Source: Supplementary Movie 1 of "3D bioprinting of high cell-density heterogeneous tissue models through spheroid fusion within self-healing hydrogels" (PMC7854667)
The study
The authors develop a way to place single multicellular spheroids inside a soft support hydrogel, and use it to build small tissue models. The gel is made of hyaluronic acid modified with adamantane or β-cyclodextrin, which bind each other reversibly.

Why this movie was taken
It is the basic demonstration of the printing method. The custom chamber has two reservoirs, one with culture medium and spheroids and one with support gel, joined by a narrow channel (750 µm wide). A pulled glass micropipette (100 µm) on a micromanipulator holds a spheroid by vacuum and moves at about 400 µm/s. The file combines microscope footage with cartoon and on-screen step labels. The footage appears to be brightfield, with no fluorescent marker mentioned; the spheroids are the large dark round objects. They are probably human mesenchymal stromal cells (MSCs), as in the matching figure, but the movie legend does not say. Spheroids in the study were about 200 or 400 µm across; the size used here, frame interval, playback speed and scale are not stated.

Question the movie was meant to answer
How do spheroids behave when handled with the micropipette, and how are they arranged in the gel?

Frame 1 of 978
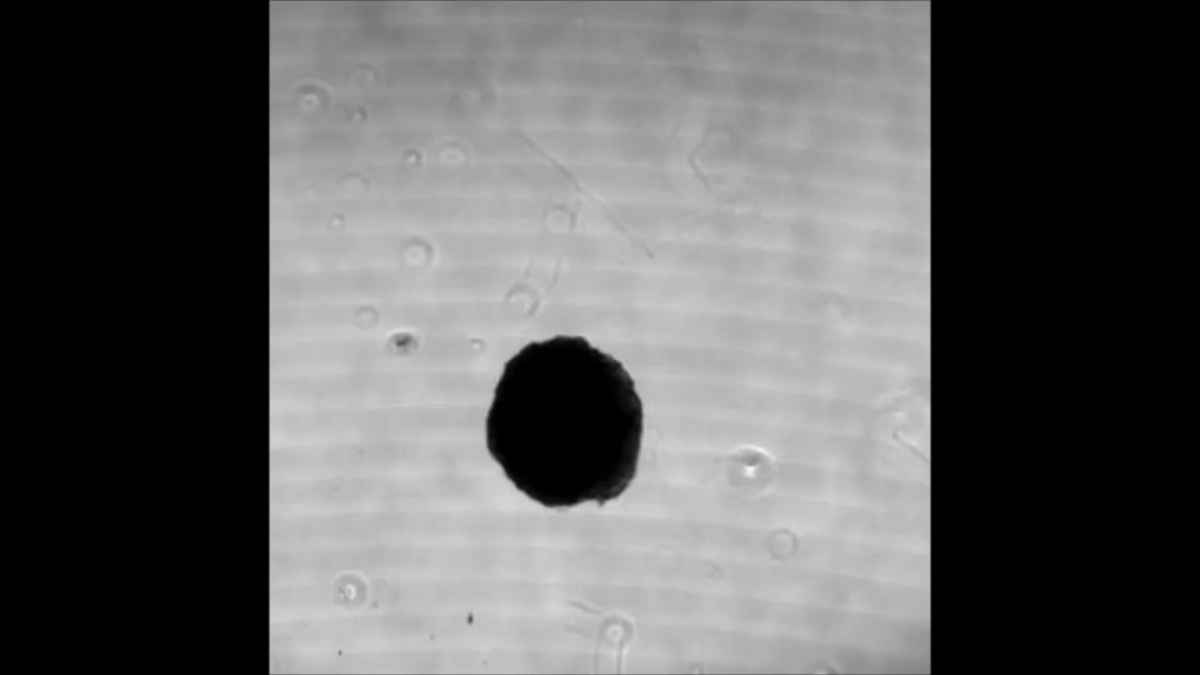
The spheroid is a compact microtissue of probably hundreds to thousands of cells, most likely human MSCs, and here it sits alone with no micropipette touching it. In other spheroid work, cadherin junctions join neighbouring cells, actomyosin tension pulls the aggregate toward a round shape, and secreted matrix reinforces it. Here the cells appear to have finished compacting: they scatter and absorb so much brightfield light that the interior is opaque, and they share one continuous, slightly oval boundary. Small bumps along that boundary are probably individual surface cells, and a tiny projection on one side may be a loosely attached cell or debris. Opacity hides the core, so this view cannot show whether cells inside are alive.

The spheroid is probably still in the medium reservoir. The experiment will test whether its cohesion survives local suction, lifting and being dragged into the support gel. That gel is held together by reversible adamantane–β-cyclodextrin bonds, which should break under the moving spheroid's stress and re-form behind and around it, holding it in place. Because tissue like this is viscoelastic, brief suction may dimple it without pulling cells apart. Its present outline, with no visible indentation, is the baseline for judging that deformation.

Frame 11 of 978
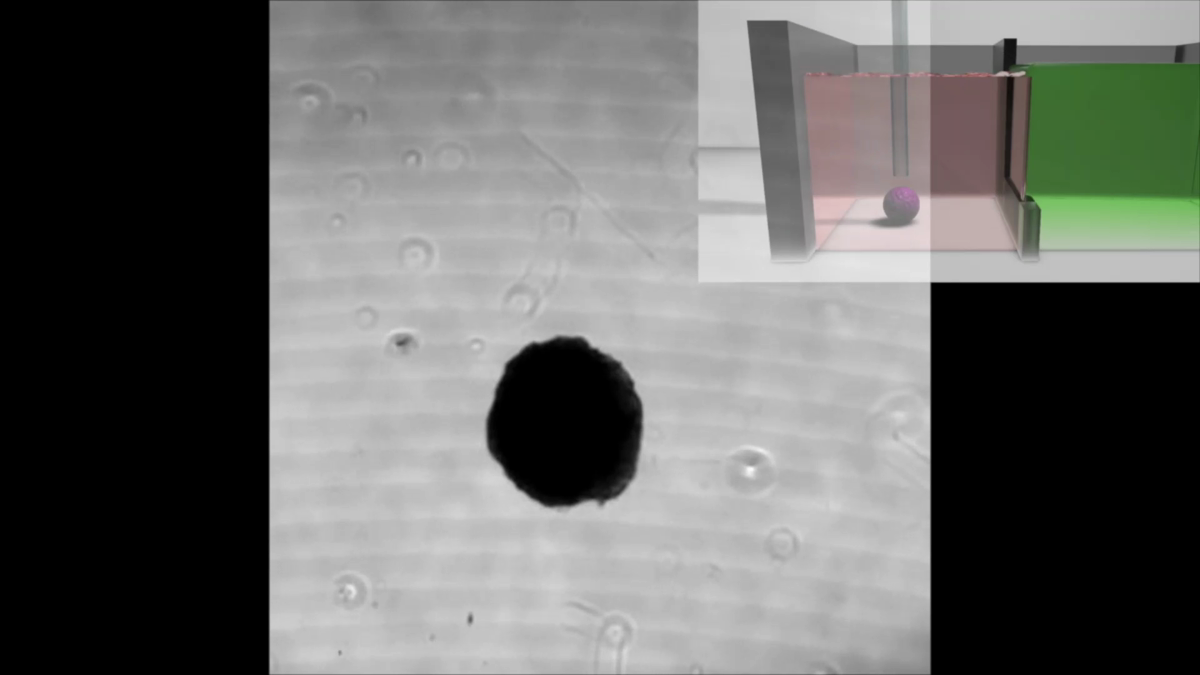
The spheroid stays at rest, and its oval outline and surface bumps do not change. That is expected for a compacted tissue over so short an interval, since in other spheroids rounding and remodelling usually take hours. No suction dimple has appeared, so the baseline shape still holds.

What is new is a cartoon of the set-up, which is a plan of the experiment rather than data. It draws the spheroid on the floor of the medium reservoir with the open pipette tip just above it and the support gel beyond a divider, which supports the earlier guess that the real spheroid is still in medium. Cell aggregates are slightly denser than medium, so the spheroid has probably settled under its own weight, with no gel network around it to hold it up. If it has not spread and stuck to the floor, suction should have to overcome little more than its small buoyant weight and fluid drag.

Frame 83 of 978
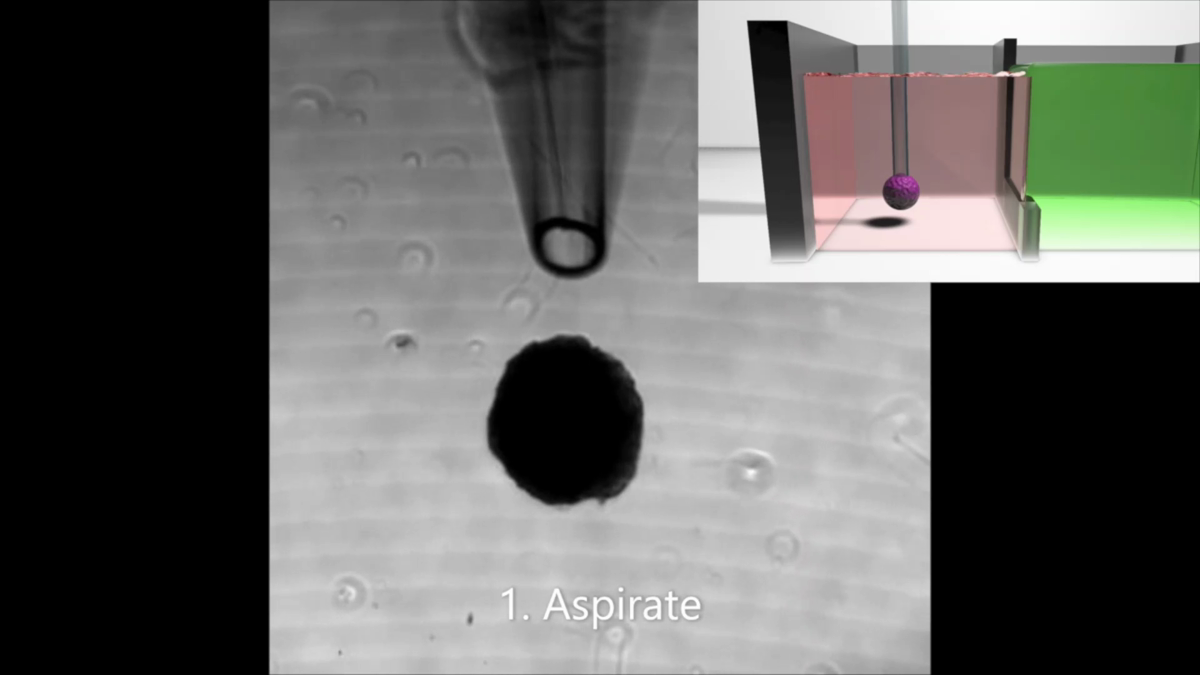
The spheroid is still resting freely and has not yet been picked up. The micropipette advances through the medium, then stops just short of the spheroid and holds there, while the spheroid neither shifts nor rolls and shows no dimple or drawn-out cells. Flow toward a small opening weakens steeply with distance, so any suction already on is probably too weak at this gap to lift it. Its weight and slight adhesion to the floor could also hold it in place. The cartoon already shows it lifted, so it runs ahead of the real tissue.

The tip now gives a rough scale: the spheroid is about twice as wide as the pipette's outer rim, so if that rim is the stated 100 µm, it belongs to the roughly 200 µm class. Because the opening is much narrower than the spheroid, suction should grip a patch of surface cells rather than swallow the whole tissue. Cell–cell junctions and matrix would then have to spread that local pull through the aggregate.

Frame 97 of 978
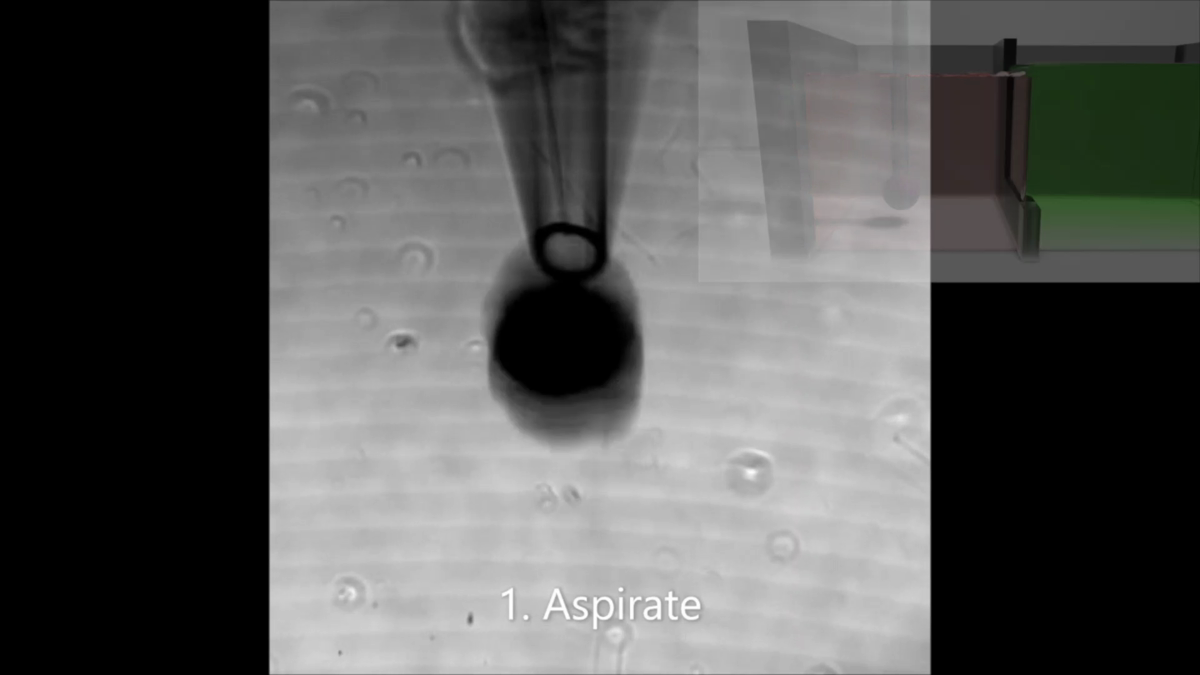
The spheroid has broken free of its resting place and is being drawn to the pipette by suction. The tip first nudges closer by about 3% of the spheroid's width and stops, and the spheroid creeps toward it by about 1%, perhaps as inflow begins to tug. Then, within a couple of frames, it leaps about two-thirds of its own width to the now stationary tip. A start this abrupt suggests that suction was switched on or raised, and that inflowing medium drags the whole tissue along. The spheroid leaves with no visible tether or drawn-out cells, so any adhesion to the floor was weak and its cell–cell cohesion was stronger.

The grey fringe around a darker centre is most likely motion blur, perhaps with some defocus from lifting, rather than cells shedding or a dense core. That blur hides any dimple, and a seal on the opening is not yet certain. Two small specks now show where the spheroid lay; they could be shed cells or debris it had been covering.

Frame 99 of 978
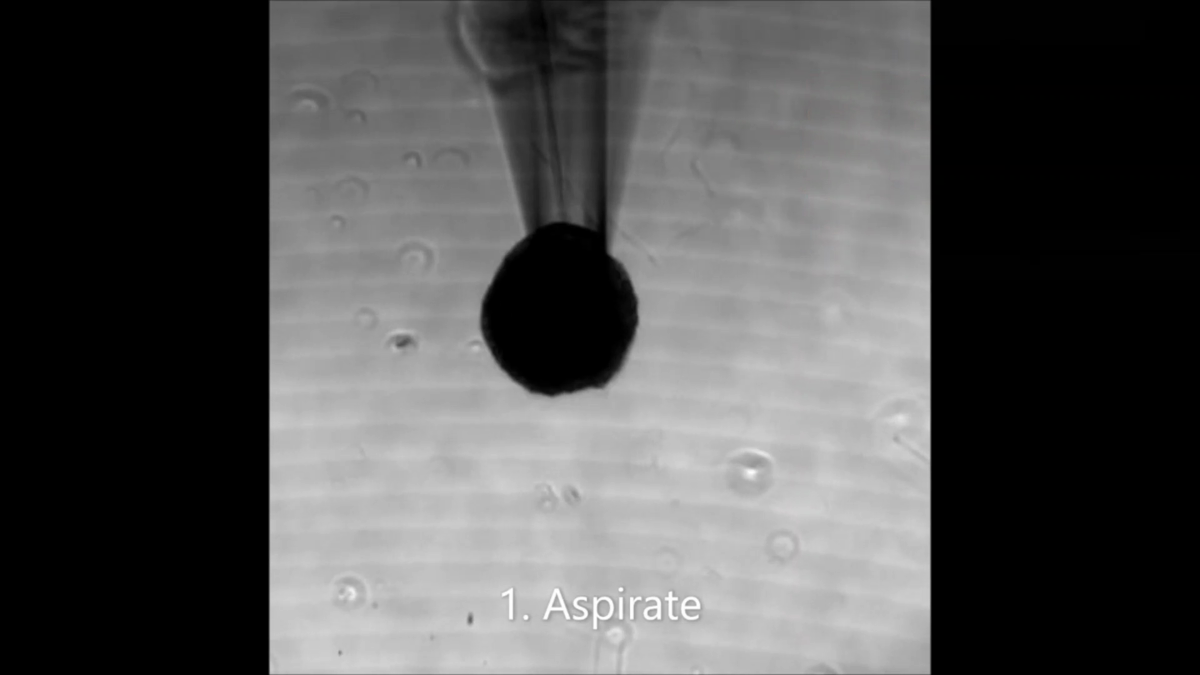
The spheroid has reached the micropipette and now sits over its opening, most likely held there by suction. Its edge is sharp again and its surface bumps are visible, with no trailing cells or fragments. The grey fringe has gone, which supports motion blur over shedding: the dark "core" was probably the overlap of successive positions.

As the tissue covers the opening, inflow should fall and the pressure difference should begin to act directly on the patch of cells there. Cell–cell junctions, cortical actomyosin and matrix would then spread that load through the aggregate. The silhouette is slightly longer toward the pipette, but the dark glass rim merges with it, so this does not prove the tissue is stretched. Any dimple lies hidden within the opaque contact. The free sides remain rounded, so the whole tissue has not visibly collapsed. Whether the grip is secure will show when the pipette carries it away.

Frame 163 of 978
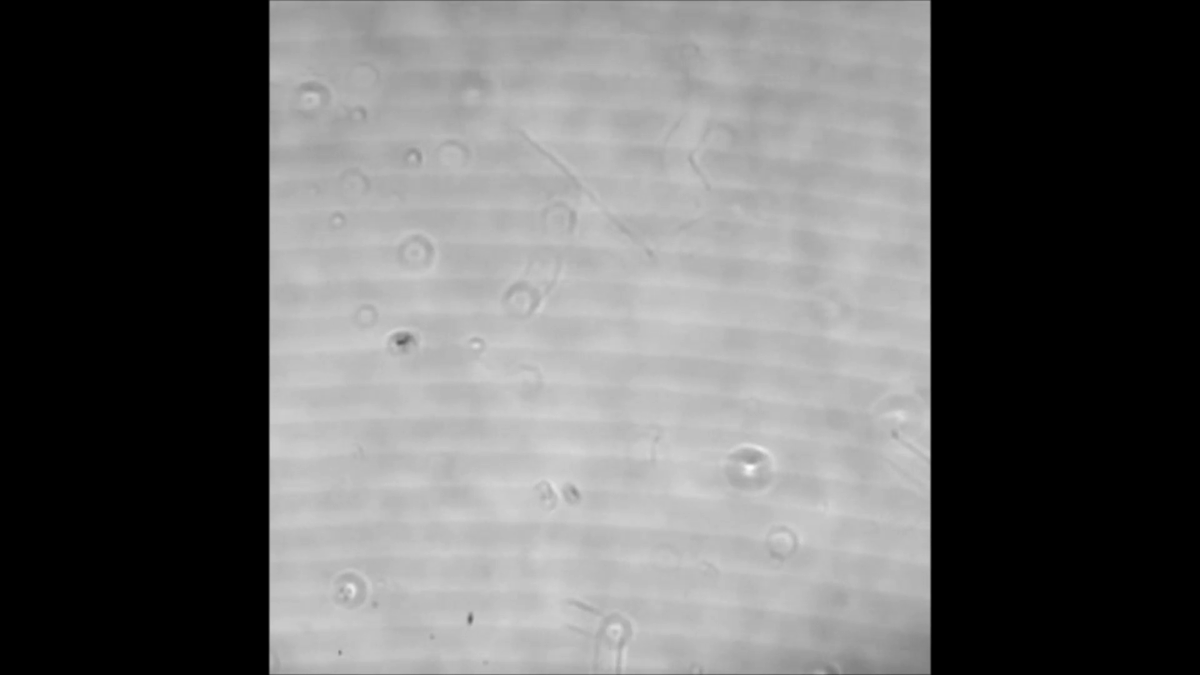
The suction grip holds under load: the pipette carries the spheroid away as one piece, leaving this part of the reservoir empty. The tissue first sits on the almost stationary tip, where its free end draws in by roughly 3% while its width stays the same. This may be the held patch creeping slightly into the opening, as viscoelastic aggregates do in micropipette aspiration, but a slight lift or tilt could look the same.

The pipette then withdraws quickly. A small shoulder on the spheroid's free side keeps its position relative to the tip, so the tissue neither rolls nor slips visibly, and no cells trail behind. Junctions and matrix therefore withstand both suction and drag at this scale, although cell injury at the contact would not show.

The marks uncovered along its path resemble those across the field and stay put, so the specks I suggested might be shed cells were more likely already there. Entry into the gel is not yet shown.

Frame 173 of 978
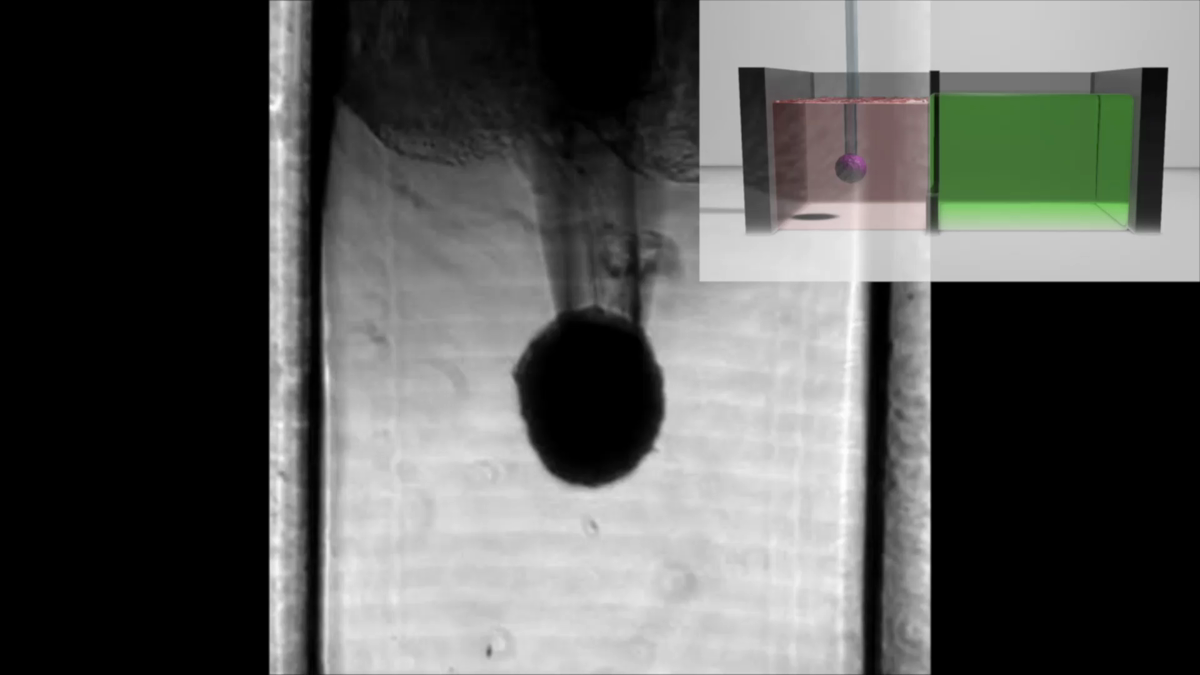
The spheroid reappears still gripped on the micropipette, now between two parallel walls that are probably the 750 µm channel leading to the support gel. The empty view persists until a cut, so the journey here is not shown and I cannot be sure this is the same spheroid.

If the walls are 750 µm apart, the tissue is about 190 µm wide and 240 µm long and the pipette roughly 100 µm, which supports the 200 µm class. The spheroid has more than its own width of clearance on each side, so its surface cells should not scrape the walls.

The tissue is longest along the pipette axis, and its gripped end slopes toward the tip. If the magnification is unchanged, it is narrower and slightly longer than the spheroid that was carried off. Suction may be drawing that cap of cells inward while junctions and matrix hold the rest together, but an originally oval shape, a different view or a different spheroid could explain this too. No cells trail from it. Clear medium still surrounds it. The dark granular mass behind it, which the pipette shaft already passes through, is probably the edge of the support gel. Gel entry by the tissue is therefore still to come.

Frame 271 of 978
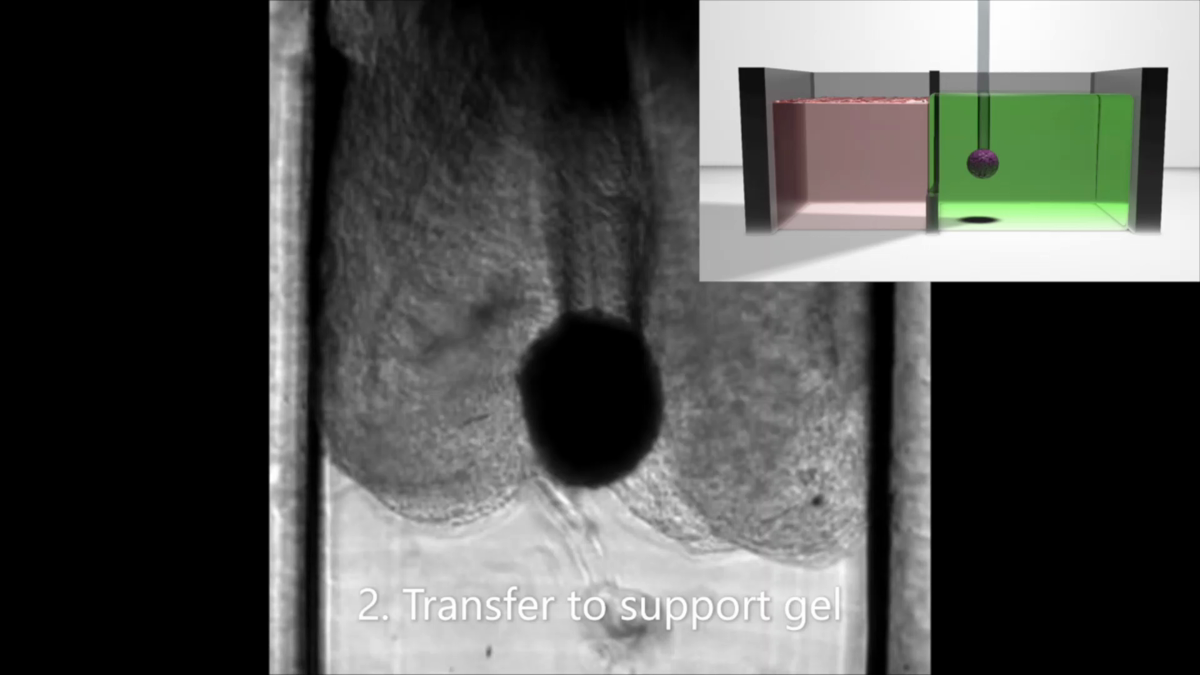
The micropipette draws the spheroid backward, gripped end first, into what is most likely the support gel, as the step label says. The granular, two-lobed mass closes in past the tissue at a nearly steady pace while marks on the channel wall drift the same way, so the view is following the pipette and the gel itself is probably not flowing. The lobes flank the shaft, so the pipette had probably already cut into the gel here on its way out to the spheroid.

The spheroid keeps its length, width and side bump to within a few percent. Its cohesion, and the suction grip, therefore exceed the drag of a gel whose adamantane–β-cyclodextrin bonds are probably breaking locally as it passes. In another yield-stress gel, this drag was estimated to be the main force the suction must resist (PMC7695349).

A translucent clump slides past the spheroid together with the gel front, so it is not shed tissue; the thin strands behind the spheroid are perhaps drawn-out gel. The free end still borders a notch between the lobes, so closure by re-formed bonds is not yet shown.

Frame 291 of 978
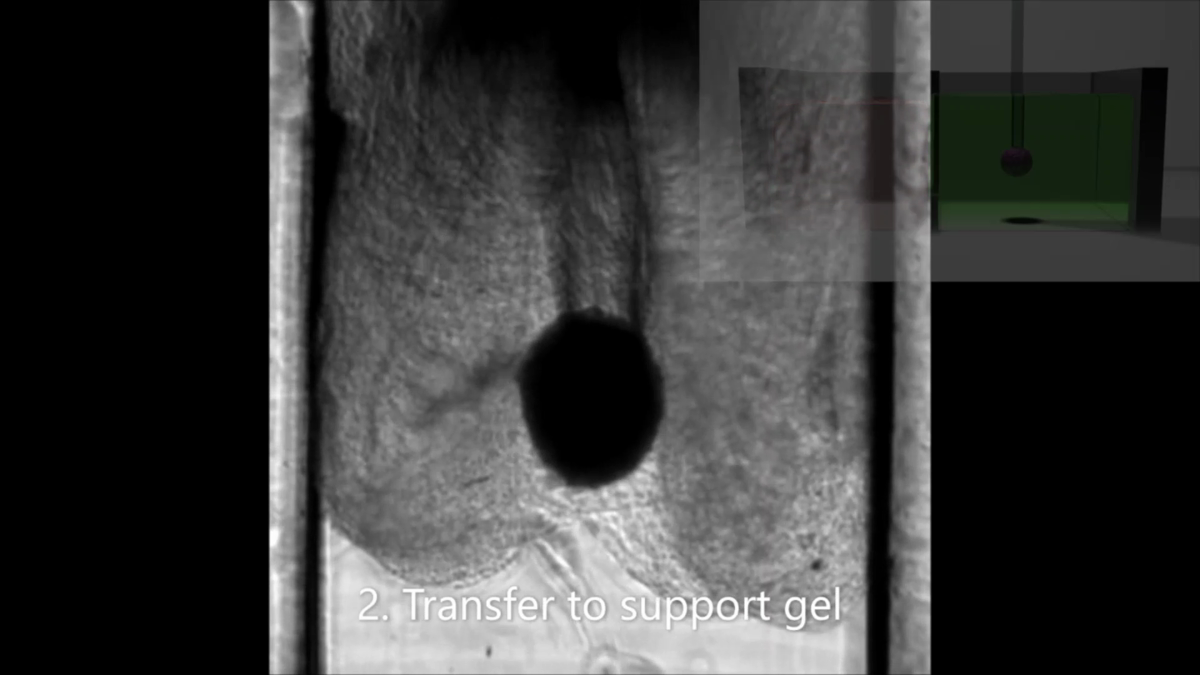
The spheroid now lies within the support gel, with gel along both flanks to beyond its free end, but the path behind it has not closed. The tissue leaves a bright wake almost as wide as itself. A quarter of its length back, this wake is nearly as bright as open medium and far brighter than the gel beside it. It is therefore probably gel-poor and filled largely with medium. Its fine grain may be thin gel dragged along, or gel lying above or below the track. Gel stressed by the passing tissue probably yields as host–guest bonds break, and is pushed aside faster than it can flow back. The pipette's earlier passage could have opened part of this path. In the same study's movie of bead-labelled gel, a moving spheroid likewise leaves a nearly bead-free track that narrows only slowly.

The notch and its strands fall behind together with the gel front and wall marks, so the bulk gel stays put.

The spheroid keeps its size, oval outline and side bump, so its cohesion still withstands the drag. A dark streak now touches its side but moves at the gel's pace and lay in the gel beforehand, so it is probably gel structure rather than cells pulled from the surface.

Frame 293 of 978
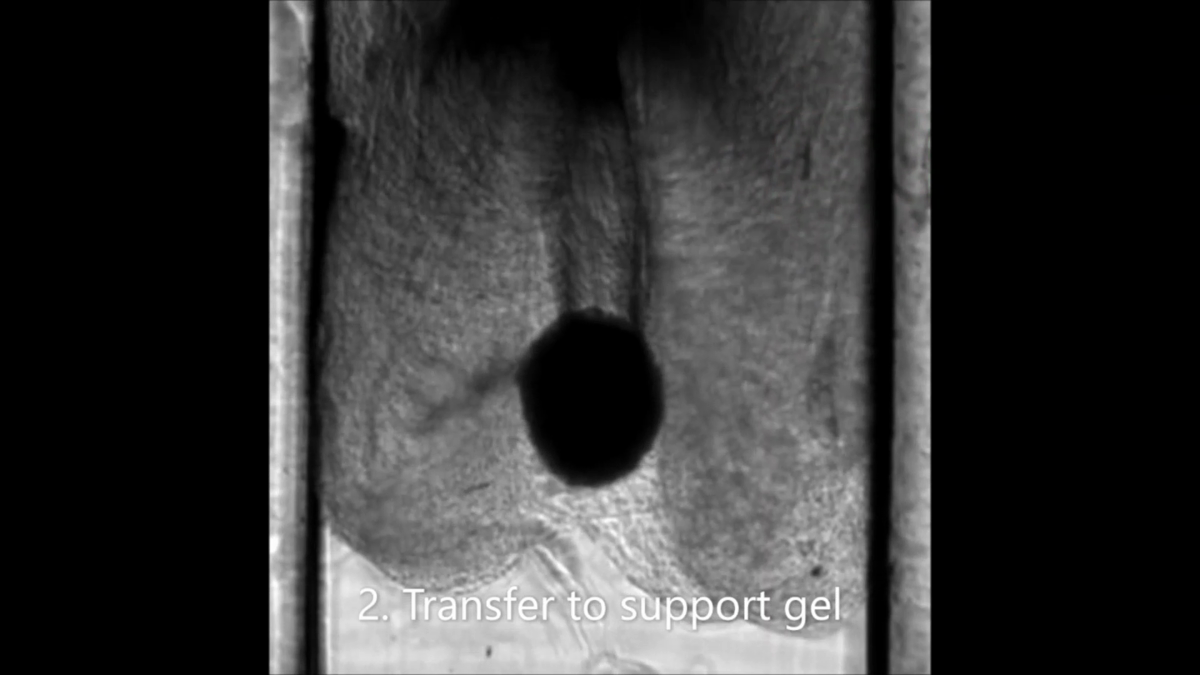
The spheroid is still being drawn deeper into the support gel, but only slightly over these two frames: the gel front and the specks inside the gel slip back past it by about 3% of its length. Its oval outline, side bump and seat on the pipette do not change, so suction and cohesion still hold against the gel's drag. The bright wake behind its free end lengthens only marginally and stays nearly as wide as the tissue, and the notch at the gel–medium edge persists, so there is no evidence yet of healing.

The main change is that the cartoon fades out, uncovering gel that was already there. This gel is continuous from the spheroid's flank to the channel wall, with no open crack beside the tissue. That fits a material yielding locally around the moving spheroid rather than fracturing widely. Fine streaks beside the pipette may be gel strained by its passage, but an uneven gel could look the same.

